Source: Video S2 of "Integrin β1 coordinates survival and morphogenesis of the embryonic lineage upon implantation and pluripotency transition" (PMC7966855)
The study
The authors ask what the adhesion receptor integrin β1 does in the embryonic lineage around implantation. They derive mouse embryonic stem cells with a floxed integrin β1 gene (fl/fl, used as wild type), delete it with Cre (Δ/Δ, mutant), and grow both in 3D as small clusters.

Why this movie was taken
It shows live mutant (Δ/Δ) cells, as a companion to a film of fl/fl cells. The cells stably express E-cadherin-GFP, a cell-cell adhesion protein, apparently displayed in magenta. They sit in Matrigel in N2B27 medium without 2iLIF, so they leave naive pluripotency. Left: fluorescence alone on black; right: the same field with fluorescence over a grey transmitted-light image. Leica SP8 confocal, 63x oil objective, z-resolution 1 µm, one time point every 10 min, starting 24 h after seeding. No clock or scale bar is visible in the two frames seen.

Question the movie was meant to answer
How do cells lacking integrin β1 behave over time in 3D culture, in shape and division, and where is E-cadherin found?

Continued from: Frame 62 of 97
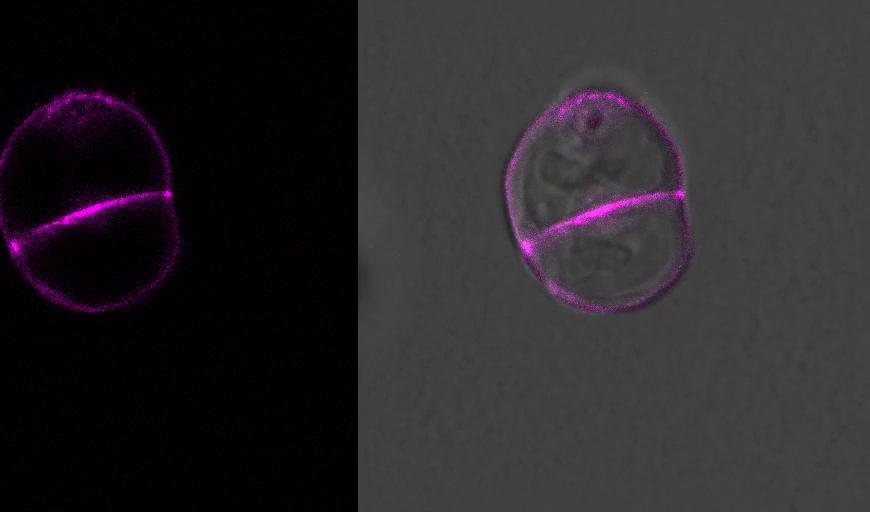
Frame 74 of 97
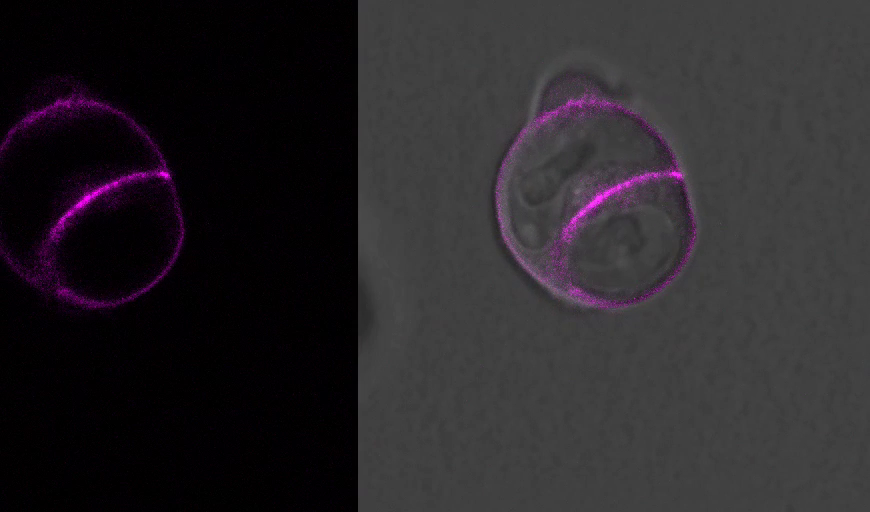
The upper cell gradually wraps around the lower one, which becomes rounder while their E-cadherin adhesion persists. Over two hours, one end of the contact stays anchored at the outer surface while the other shifts toward the lower pole, and the contact deepens into an arc. Sustained bowing strengthens the case for higher tension or pressure in the lower cell, or a softer upper cortex. Rolling probably contributes, because the moving end loses its bright spot by about 40 minutes and broadens into haze, as expected for an oblique contact.

E-cadherin stays strongest midway. Diffuse signal flanks even this sharp stretch, at similar strength in both cells, perhaps from protein trafficking near the contact, reviving the earlier idea of an internal pool.

The small body persists as a pale, out-of-focus bump throughout and sharpens into a weakly labelled cap by two hours, which makes overlap likelier than engulfment. The lower cell's apparently intact, rounded nucleus suggests interphase; no division or central lumen is visible.

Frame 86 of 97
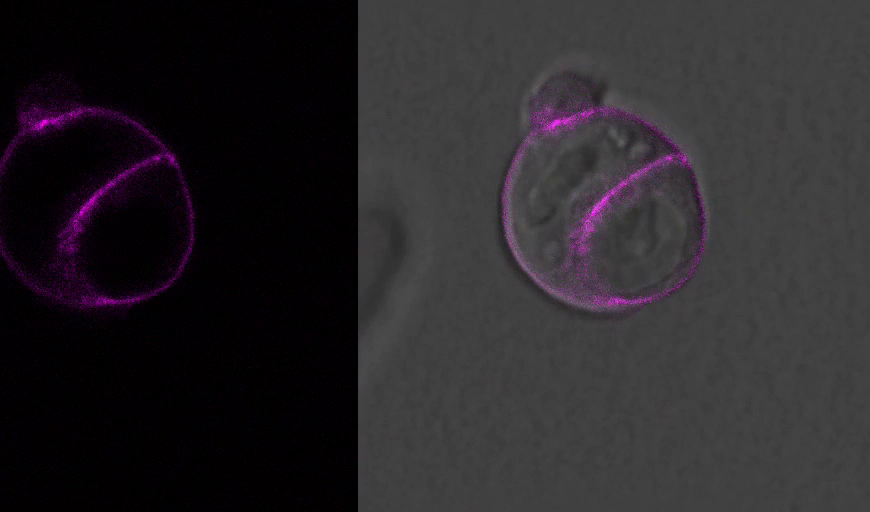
The two larger cells hold a stable, E-cadherin-rich contact, but the upper cell does not keep wrapping the lower one. The arc flattens modestly by about 60 minutes, then deepens again, so the earlier "gradual wrapping" was probably partly tilt. Its lower end stays hazy, as expected for adhesion cut obliquely. From about 20 minutes the diffuse signal beside the sharp stretch becomes lopsided: for more than an hour it is two to three times stronger in the upper cell than in the lower. It later weakens in step with the contact itself, which dims by roughly a quarter, perhaps through bleaching or tilt. An internal E-cadherin pool in the upper cell remains possible, although a slightly tilted contact would also put haze on one side.

The small body nearly vanishes at 20 minutes, reappears as a hazy cap by 40, and ends as a rounder knob on a narrower base. E-cadherin condenses from a broad band into a short, bright line there, so the body remains adherent. Its rounding could reflect higher cortical tension, loosening adhesion or continued rolling.

The lower cell's rounded nucleus persists. No division has been visible in about 14 hours. Mouse embryonic stem cells leaving the naive state had a median cycle of 10.5 hours in other work (PMC6541595), and both cells of the companion fl/fl pair divide within 13 hours, so these cells may be cycling slowly or arrested. No central lumen is visible.

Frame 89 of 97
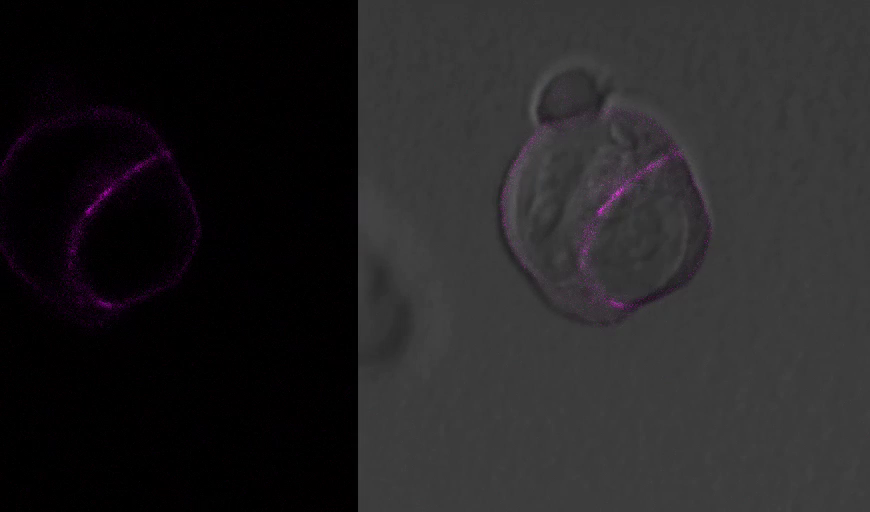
The two larger cells stay firmly joined while their outlines become less rounded. The lower part of their contact stays hazy for 20 minutes and then shows as a thin, curved line at 30, almost from surface to surface. By then E-cadherin signal everywhere has fallen by more than half, which would strip away weak haze first, so this line does not show that E-cadherin has gathered there. It does show that the contact continues to the lower cell's outer surface. The arc still curves around the lower cell, consistent with higher tension or pressure there. A lobe of the upper cell bulges beyond the contact's lower end, perhaps through local cortical relaxation or tilt.

The small body stays attached, but E-cadherin at its base condenses into a bright spot at one edge by 10 minutes, then fades by 20. Its adhesion may be weakening, or its contact may have left the plane. Transmitted light darkens together with E-cadherin in the last 10 minutes while cell detail survives, so the cause is most likely detection or illumination rather than rapid E-cadherin loss, and that final dimming says little about adhesion. No division or central lumen is visible.

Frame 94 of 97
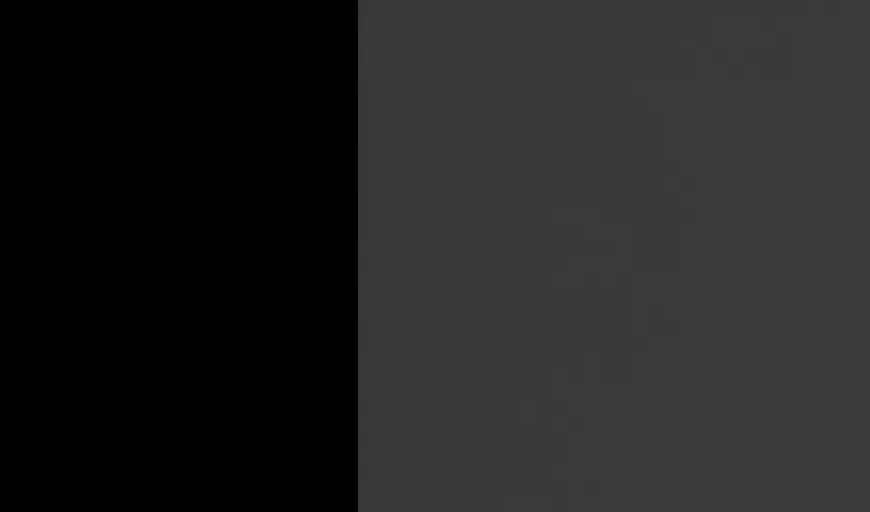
Nothing can be said about the cells over these 50 minutes, because both E-cadherin-GFP and all transmitted-light detail disappear within the first 10 minutes and do not return. Dying or detaching cells would leave debris, and loss of E-cadherin would leave unlabelled cell bodies, but even the neighbouring out-of-focus object and the matrix texture are gone. Failed imaging or lost focus is therefore the likely cause, and the dimming just before may have been its first sign, so it should not be read as weakening adhesion.

The last informative view, nearly 15 hours in, shows the two larger cells still joined by a curved, E-cadherin-rich contact, with the small body attached. Up to then, the cluster had kept its cell-cell adhesion, with no visible division or central lumen. If these are the Δ/Δ cells, cadherin adhesion can persist without integrin β1; whether they later divide or organise is left unanswered here.

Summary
E-cadherin on neighbouring cells binds across their contact and couples to contractile actin, so the cluster's shape reflects adhesion balanced against cortical tension. In other work, integrin β1 adds a basal cue from the matrix: mouse embryonic stem cells without it form disorganised clumps in Matrigel and open no central lumen (PMC3991392).

At the start, about 24 h after seeding, two cells share a curved, E-cadherin-rich contact, with much weaker signal on matrix-facing surfaces. Over the first 5 h the contact repeatedly reorients while blebs rise and retract, probably as the cluster rolls in the Matrigel; at 1 h 50 min the contact leaves the section and the smaller cell cannot be made out. From about 5 to 7.5 h further E-cadherin-rich contacts enter the section, and a small, round body indents a larger cell. Large blebs are last seen at about 5 h 40 min, and by 9 to 10 h the two larger cells share a nearly straight contact. It later bows around the lower cell, partly flattening and deepening again between 10 and 14 h. The small body comes and goes from the section but remains attached. Imaging fails at about 14 h 50 min, with adhesion last seen intact.

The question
The movie answers this in part. E-cadherin is concentrated at cell-cell contacts, roughly four to eight times brighter than on outer surfaces through the informative period (frames 1, 31, 44 and 62). Cells assumed to lack integrin β1 therefore keep cadherin adhesion while their cluster rolls, blebs and changes contact shape. No division is visible up to frame 89, although one out of plane could be missed, and no central lumen appears. The companion fl/fl film differs: its contact keeps its orientation within about 6° for nearly 11 h, its cells carry thin protrusions but no round blebs, and both divide, at about 10 h 50 min and 12 h 40 min. These differences fit weaker anchorage and slower cycling without integrin β1, but they cannot establish it: only one cluster of each kind is followed, genotype rests on file order and polarity is unmarked. Frames 90 to 97 carry no cell information.

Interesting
1. The cluster seems to roll repeatedly and bleb early (frames 1 to 44), whereas the fl/fl pair hardly turns and does not bleb. Weak matrix anchorage could explain both. In human embryonic stem cells, laminin and focal adhesion kinase switch blebbing off, although blocking integrin α6 had little effect (PMC6414319). I am fairly sure of reorientation, but unsure of its cause. Tracking nuclei and Matrigel beads in 3D, in many Δ/Δ, fl/fl and integrin-rescued clusters, would separate rolling from drift and test integrin dependence.

2. The small body has no clear nucleus, contains an inclusion and stays bound by E-cadherin (frames 44 to 89). It may be a degenerating cell or a fragment retained by adhesion; a healthy third cell is less likely. Confidence is low to moderate. Full z-stacks with live DNA, membrane and caspase reporters would distinguish these.

3. E-cadherin is brightest near the contact's ends at first, but midway by about 9 h, with bright spots remaining at the ends (frames 1 and 62). The fl/fl contact also becomes brightest midway, from about 5 h. Central gathering of E-cadherin may therefore not need integrin β1, though it could be delayed or simply hidden by rolling here. Whether it marks a future apical site is unknown. Confidence is low because tilt alters brightness. Volumetric imaging with a uniform membrane marker, actin and PAR6 or podocalyxin would test this.

